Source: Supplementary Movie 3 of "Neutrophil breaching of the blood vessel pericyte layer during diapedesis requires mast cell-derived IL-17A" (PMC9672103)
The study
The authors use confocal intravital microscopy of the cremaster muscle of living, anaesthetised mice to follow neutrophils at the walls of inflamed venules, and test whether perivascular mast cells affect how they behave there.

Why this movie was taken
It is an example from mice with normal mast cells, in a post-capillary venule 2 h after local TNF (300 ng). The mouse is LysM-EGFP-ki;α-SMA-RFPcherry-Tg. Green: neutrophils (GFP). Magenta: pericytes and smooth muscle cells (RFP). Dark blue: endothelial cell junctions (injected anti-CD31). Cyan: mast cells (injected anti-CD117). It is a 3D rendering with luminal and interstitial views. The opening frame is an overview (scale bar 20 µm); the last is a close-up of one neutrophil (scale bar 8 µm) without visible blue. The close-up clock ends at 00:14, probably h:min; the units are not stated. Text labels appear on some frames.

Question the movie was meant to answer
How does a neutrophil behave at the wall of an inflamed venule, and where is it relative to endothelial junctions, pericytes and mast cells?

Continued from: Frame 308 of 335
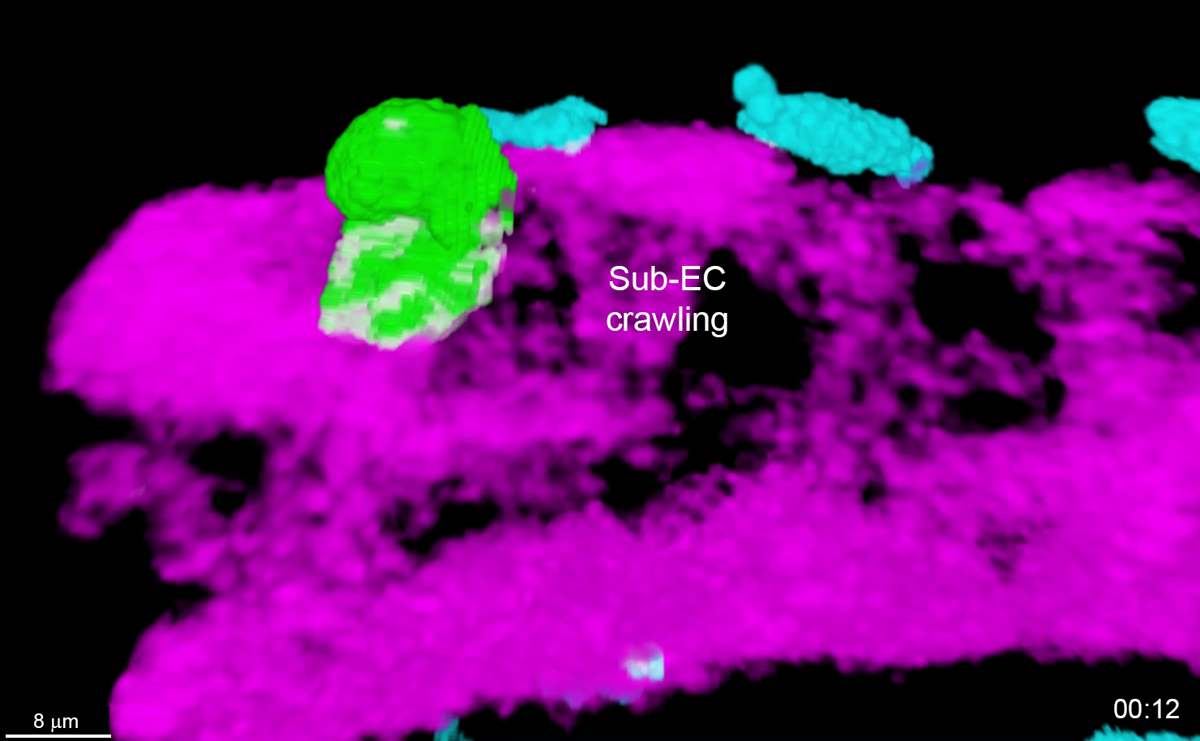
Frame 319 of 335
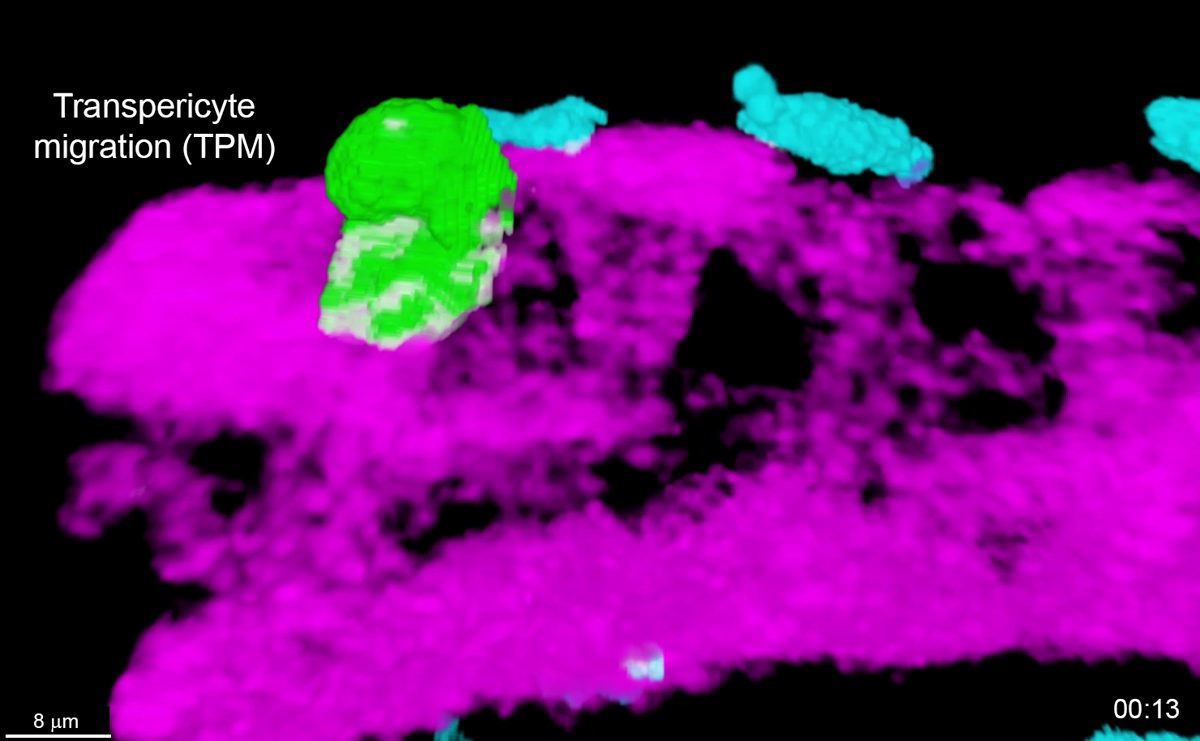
The neutrophil is now in the phase the authors call transpericyte migration (TPM), which supports my reading that it is half out of the sleeve: the RFP-free bulge outside, the RFP-overlapped rear still beneath. It also makes a second, overlapping neutrophil less likely. The cell shows no further progress, but although the clock steps to 00:13, the fluctuating pericyte mesh is unchanged, so this is probably the same volume and not a cell stuck in its gap. By the clock, crawling between the two barriers lasted roughly 7 minutes, give or take a minute.

An apparent pericyte opening about 10 µm wide, partly hidden by the earlier label, lies some 14 µm along the wall, yet the neutrophil is leaving beside the mast cell. Opening size alone may therefore not decide the exit; local mast-cell or pericyte signals could contribute, though the dim mesh makes that opening uncertain and one cell cannot show a preference. Its rear has yet to clear the sleeve.

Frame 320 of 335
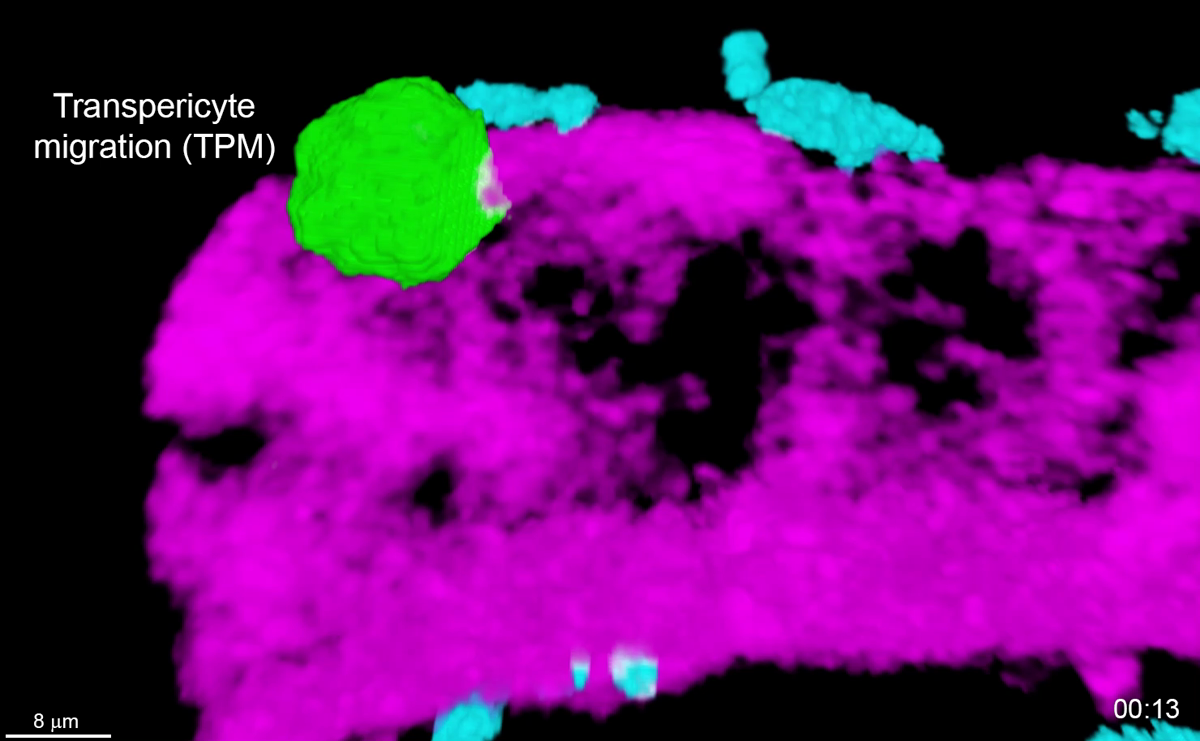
The neutrophil has now pulled most or all of its rear through the pericyte sleeve and rounded up on the outer face, nearly completing its second crossing. In one recorded step, probably about a minute, and allowing for wall drift, its trailing end draws up about 3–4 µm while the front gains almost nothing. The two-part cell, about 19 µm long, thus becomes a nearly smooth sphere about 16 µm across. Rear myosin II contraction, with the nucleus and body relaxing as confinement ends, would explain this.

RFP overlap, which covered much of the rear, shrinks to a patch about 4–5 µm tall on the flank nearest the mast cell. That may be a last foothold in the sleeve, perhaps marking the exit. No distinct hole shows where the rear lay, consistent with a small gap, though the cell covers part of that area.

The neutrophil still touches or overlaps the mast cell, so it has emerged beside it but has not yet left the wall.

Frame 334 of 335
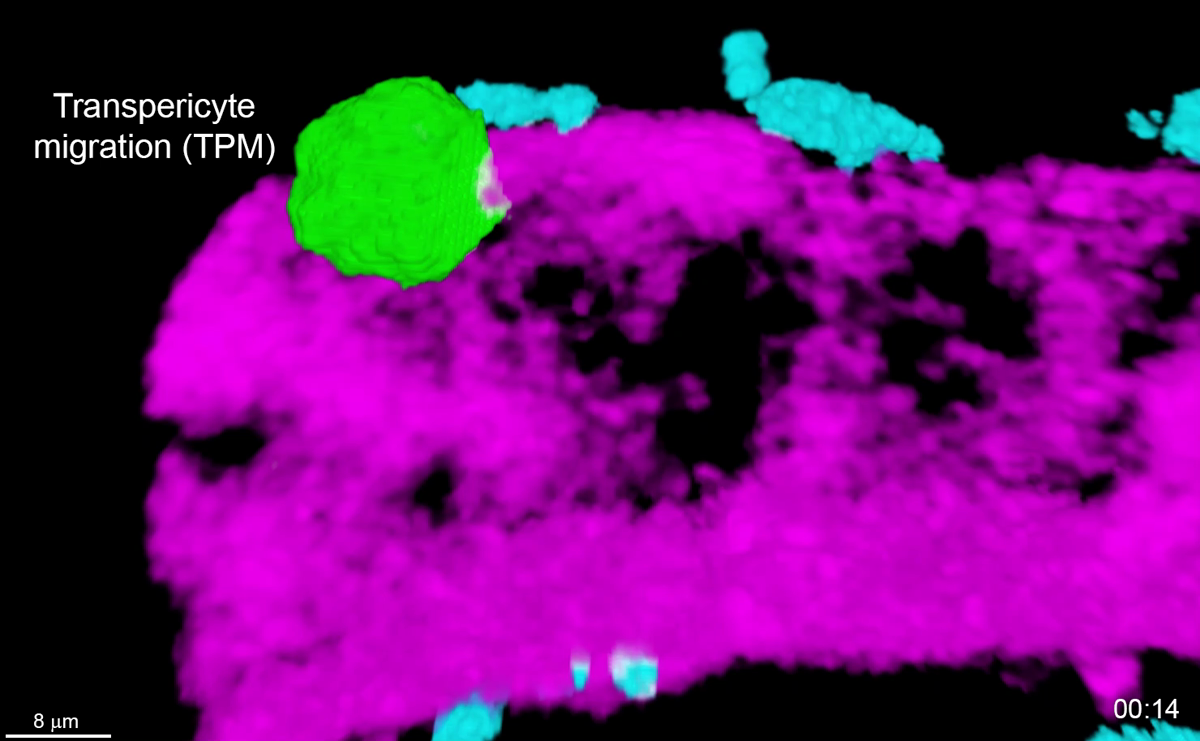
The neutrophil shows no further behaviour: it remains a rounded cell on the outer face of the pericyte sleeve, with the same small RFP overlap on one flank and the same contact or overlap with the mast cell. The clock steps to 00:14, but the pericyte mesh is also unchanged down to its small openings, so this is probably the same recorded volume and no evidence that the cell is being held there.

The movie therefore ends with the neutrophil across the endothelium and most or all of the way through the pericytes, but not seen to leave the wall. Beneath the sleeve it went from near one mast cell's small fragments, past sparse pericyte patches, to the circled mast cell its first process had pointed at, and it emerged there. Local mast-cell signals acting on the neutrophil or on pericytes could favour such a path, but this one cell cannot separate that from chance. In the companion movie from mast-cell-deficient mice, one neutrophil still appears beneath the pericytes over an hour after crossing the endothelium; that fits such an effect, but is also a single cell.

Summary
In TNF-inflamed venules generally, neutrophils cross endothelium and then a pericyte sleeve, using integrin grip, actin-driven protrusion and myosin II contraction. Two hours after TNF, neutrophils crowd this wall, singly and in clusters, with mast cells outside (overview). One neutrophil starts compact beside a CD31 junction, then polarises in the phase labelled transendothelial migration, extending toward the side where a circled mast cell lies. At 00:05 (probably h:min) the view turns to the interstitial side, where most of its body already seems to be through. Until about 00:12 it crawls beneath the pericytes: it spreads lobes, bends into a C, stretches to about 29 µm, then pulls its rear along, passing sparse pericyte patches. Its gap to the circled mast cell closes from about 18 µm to apparent contact at 00:11. It withdraws about 3 µm, and around 00:13 bulges through the sleeve beside that cell. By about 00:14 its rear has followed and it has rounded up outside, still apparently touching the mast cell. Each new shape comes within a few frames of a clock minute.

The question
The movie answers partly. One neutrophil crosses the wall in stages: endothelium (frame 149, probably mostly across by 187), crawling between endothelium and pericytes (226–296), then the sleeve (308–320). A CD31 strand meets it at the first crossing, but overlap hides the pore, so a junctional route is likely, not shown. RFP overlap and the authors' labels support its sub-endothelial position. It leaves small mast-cell fragments behind (250–262), reaches the circled mast cell (286) and emerges beside it (308–334). Projection makes contact uncertain. One chosen cell cannot show that mast cells directed it. A companion movie from mast-cell-deficient mice shows a neutrophil crossing endothelium but apparently still beneath pericytes over an hour later; that too is one cell. Departure from the wall is not seen.

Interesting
1. The neutrophil closed on the circled mast cell from its first process onward, touched it, drew back, then exited there (149–308). It may follow and sample a local signal, or the cell may have been circled because they met. Drawing back need not involve the mast cell: the first neutrophil through a pericyte gap often protrudes several times before passing (PMC6530229). Low confidence. Test: compare distances from exits to mast cells with randomised positions, in normal and mast-cell-deficient mice.

2. It passed sparse pericyte patches, and exited although an apparent opening about 10 µm wide lay nearby (262, 319). Gaps preferred elsewhere have borders rich in CXCL1 and ICAM-1 (PMC6530229), so local cues might matter more than size. Low to moderate confidence, because the dim mesh fluctuates. Test: image a bright pericyte membrane reporter with stained low-expression matrix regions, and block pericyte-directed adhesion.

3. On emerging it became a near-sphere about 16 µm across (320), large for a mouse neutrophil. Its projected area, about 200 µm², matches its earlier compact shapes (274, 296), which argues against a merged neighbour; generous surface rendering is likely, and swelling remains possible. Rounding may mean lost confinement and grip before repolarising. Test: measure cell volume in raw stacks, and follow integrin and myosin reporters during and after exit.

